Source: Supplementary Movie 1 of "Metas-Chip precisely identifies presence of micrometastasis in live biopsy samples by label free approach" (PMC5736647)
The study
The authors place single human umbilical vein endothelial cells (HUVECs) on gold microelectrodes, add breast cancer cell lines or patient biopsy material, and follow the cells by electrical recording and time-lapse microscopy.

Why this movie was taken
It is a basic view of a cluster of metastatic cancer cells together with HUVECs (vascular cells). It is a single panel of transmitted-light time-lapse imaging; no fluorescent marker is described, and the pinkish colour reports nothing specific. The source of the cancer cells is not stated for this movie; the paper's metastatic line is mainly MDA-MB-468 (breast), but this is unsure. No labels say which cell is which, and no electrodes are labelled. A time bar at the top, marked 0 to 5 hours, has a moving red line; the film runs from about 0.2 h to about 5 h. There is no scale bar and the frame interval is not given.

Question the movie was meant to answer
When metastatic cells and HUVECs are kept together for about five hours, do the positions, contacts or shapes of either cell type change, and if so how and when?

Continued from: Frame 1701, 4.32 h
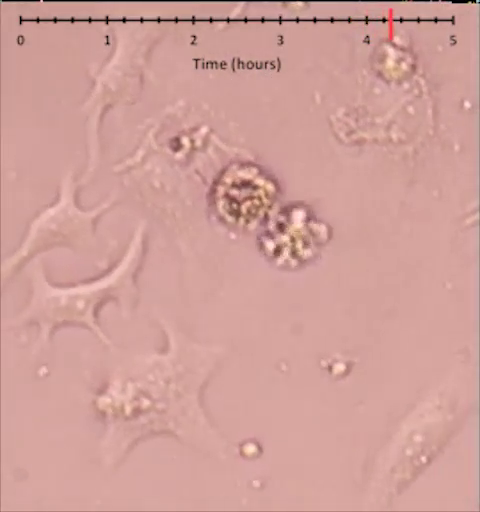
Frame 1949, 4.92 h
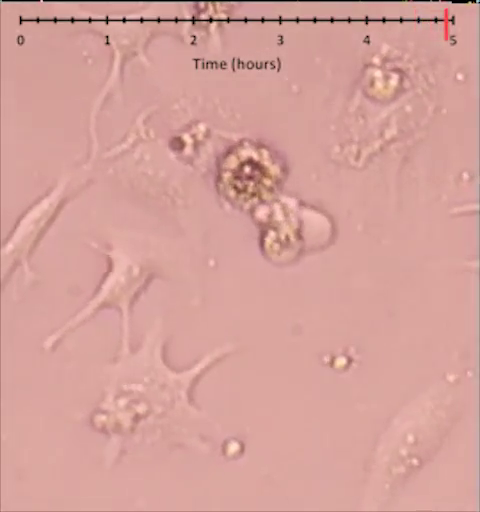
The smaller rounded body, tentatively the detached HUVEC, is now pushing out lobes almost as large as itself and taking them back. Over about 38 minutes on the frame's clock (4.28 to 4.91 h), one smooth lobe swells within about three minutes, narrows at its base, becomes a near-complete sphere on a thin neck from about 4.5 to 4.6 h, then rejoins broadly by about 4.7 h. A clear lobe next appears on the opposite side, and another on the original side at the end. Myosin pressure probably drives cytoplasm through weak cortex, while a contractile collar narrows the neck and rebuilt cortex pulls the lobe in. Ordinary blebs retract in 1–2 minutes (PMC4632591); this lobe lasted about 20, so cortex probably rebuilt slowly. Recovery suggests the cytoplasm stayed continuous and the cortex active, so fragmentation is not shown; dying and failed division remain possible.

The larger body, probably the cluster, becomes knobblier but stays attached, with no re-spreading or invasion.

Nearby flat cells keep remodelling: the one above the star-shaped granular cell sends down an arm that appears to meet it by about 4.5 h. Lasting rounding therefore remains local to the contacting pair, although one pair cannot establish cause.

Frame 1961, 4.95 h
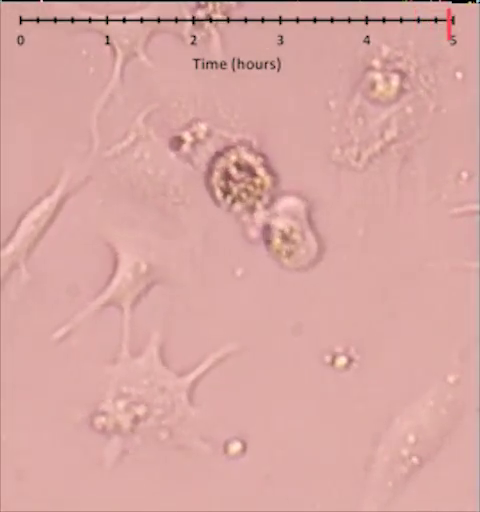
The smaller rounded body, tentatively the detached HUVEC, is pouring its granular contents into the lobe it had pushed out. Over about two minutes on the frame's clock (4.92 to 4.95 h), the clear lobe first persists while its boundary with the granular part softens. Within the next minute the granules sit in one broader body with a clear outer rim, and a new clear lobe rises beside the contact and widens. Cortex at the old lobe's base probably gave way, letting organelles follow the fluid, while myosin pressure opened another weak spot. This strengthens the case for continuous cytoplasm and against fragmentation so far, but a dying cell can still do this.

The larger body, probably the cluster, shifts slightly away and its internal pattern changes, perhaps by turning. The broad contact shrinks to a few small blebs, yet the pair stays joined, without entry or re-spreading.

The flat cell above the star-shaped one shortens its free arm slightly but keeps its apparent contact below.

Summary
Spread endothelial cells balance integrin anchorage against actomyosin tension, and over five hours that balance failed in one HUVEC, the one touching the cancer cluster. Times follow the frame's clock. The compact cluster settled from suspension onto this HUVEC's edge at 0.42 h. It slid sideways by about a third of its width between 1.07 and 1.63 h without closing on the HUVEC's granules, then approached them, slowly at first and faster from about 2.1 h. A nearby cell of unknown identity divided at 0.80–0.86 h, and its daughters re-spread and drew apart by about 2.7 h. From about 2.4 h the HUVEC's margin became visible, moved inward and turned concave. One arm recoiled at 2.72–2.73 h, and between 2.75 and 2.77 h the whole sheet collapsed into a cap on the cluster. The two merged into one ball by 2.80 h and opened into two touching round bodies by 2.86 h. Tension probably outran the remaining adhesions. Neither body re-spread by 4.95 h; the smaller one, tentatively the HUVEC, blebbed with growing lobes. Neighbouring cells kept remodelling but stayed spread.

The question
Yes, positions, contacts and shapes changed, but the movie answers only partly. It shows clearly that the HUVEC lost its spread shape and position: granules beside the cluster at 1.91 h (labelled 2.11 h), one-sided recoil at 2.72–2.73 h (labelled 2.87–2.88 h), sheet gone by 2.77 h (labelled 2.91 h), and a rounded pair from 2.86 h. The cluster moved but stayed compact, perhaps carried by the contracting HUVEC or rolling. The authors' caption marks metastatic invasion from about 1.14 h, yet I saw no protrusion into or passage through endothelium. In the paper's companion movies, HUVECs with non-malignant lymph node cells or healthy white blood cells stayed spread for about seven hours, while a HUVEC beside a malignant aspirate cell collapsed and blebbed. That favours a cancer-linked effect, but those are single fields with different cells, and one pair here, with no cell-type stain, cannot show that contact caused the retraction.

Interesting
First, the HUVEC sheet collapsed within a minute after more than two hours of contact, one side giving way about two minutes before the rest. Adhesions may fail in a cascade once load shifts to the survivors. The sequence is sure, the mechanism a guess. Elsewhere, breast cancer spheroids make lymphatic endothelium retract through secreted 12(S)-HETE, with myosin light chain phosphorylation (PMC3142797). Paxillin-GFP imaging with traction force microscopy, with and without a ROCK or lipoxygenase inhibitor, would test this.

Second, the smaller body blebbed for about two hours; one lobe lasted about 20 minutes, against 1–2 minutes for ordinary blebs (PMC4632591), and by 4.95 h granules had entered an earlier clear lobe. This could be anoikis, or a living, unanchored cell whose cortex rebuilds slowly. Blebbing is certain; identity and fate are not, because the two bodies could not be told apart while merged. Labelled HUVECs, annexin V, a caspase-3 reporter and replating would separate these.

Third, another lumpy round cell entered beside the ring-shaped flat cell by about 1.5 h, overlapped it from about 3.2 h at the latest and was still there at 4.95 h, yet that flat cell stayed spread. Overlap for over an hour and a half may not suffice for retraction; cell type, size or contact time could matter. Confidence is low. Labelled single cells, clusters and inert beads placed on HUVECs would test this.

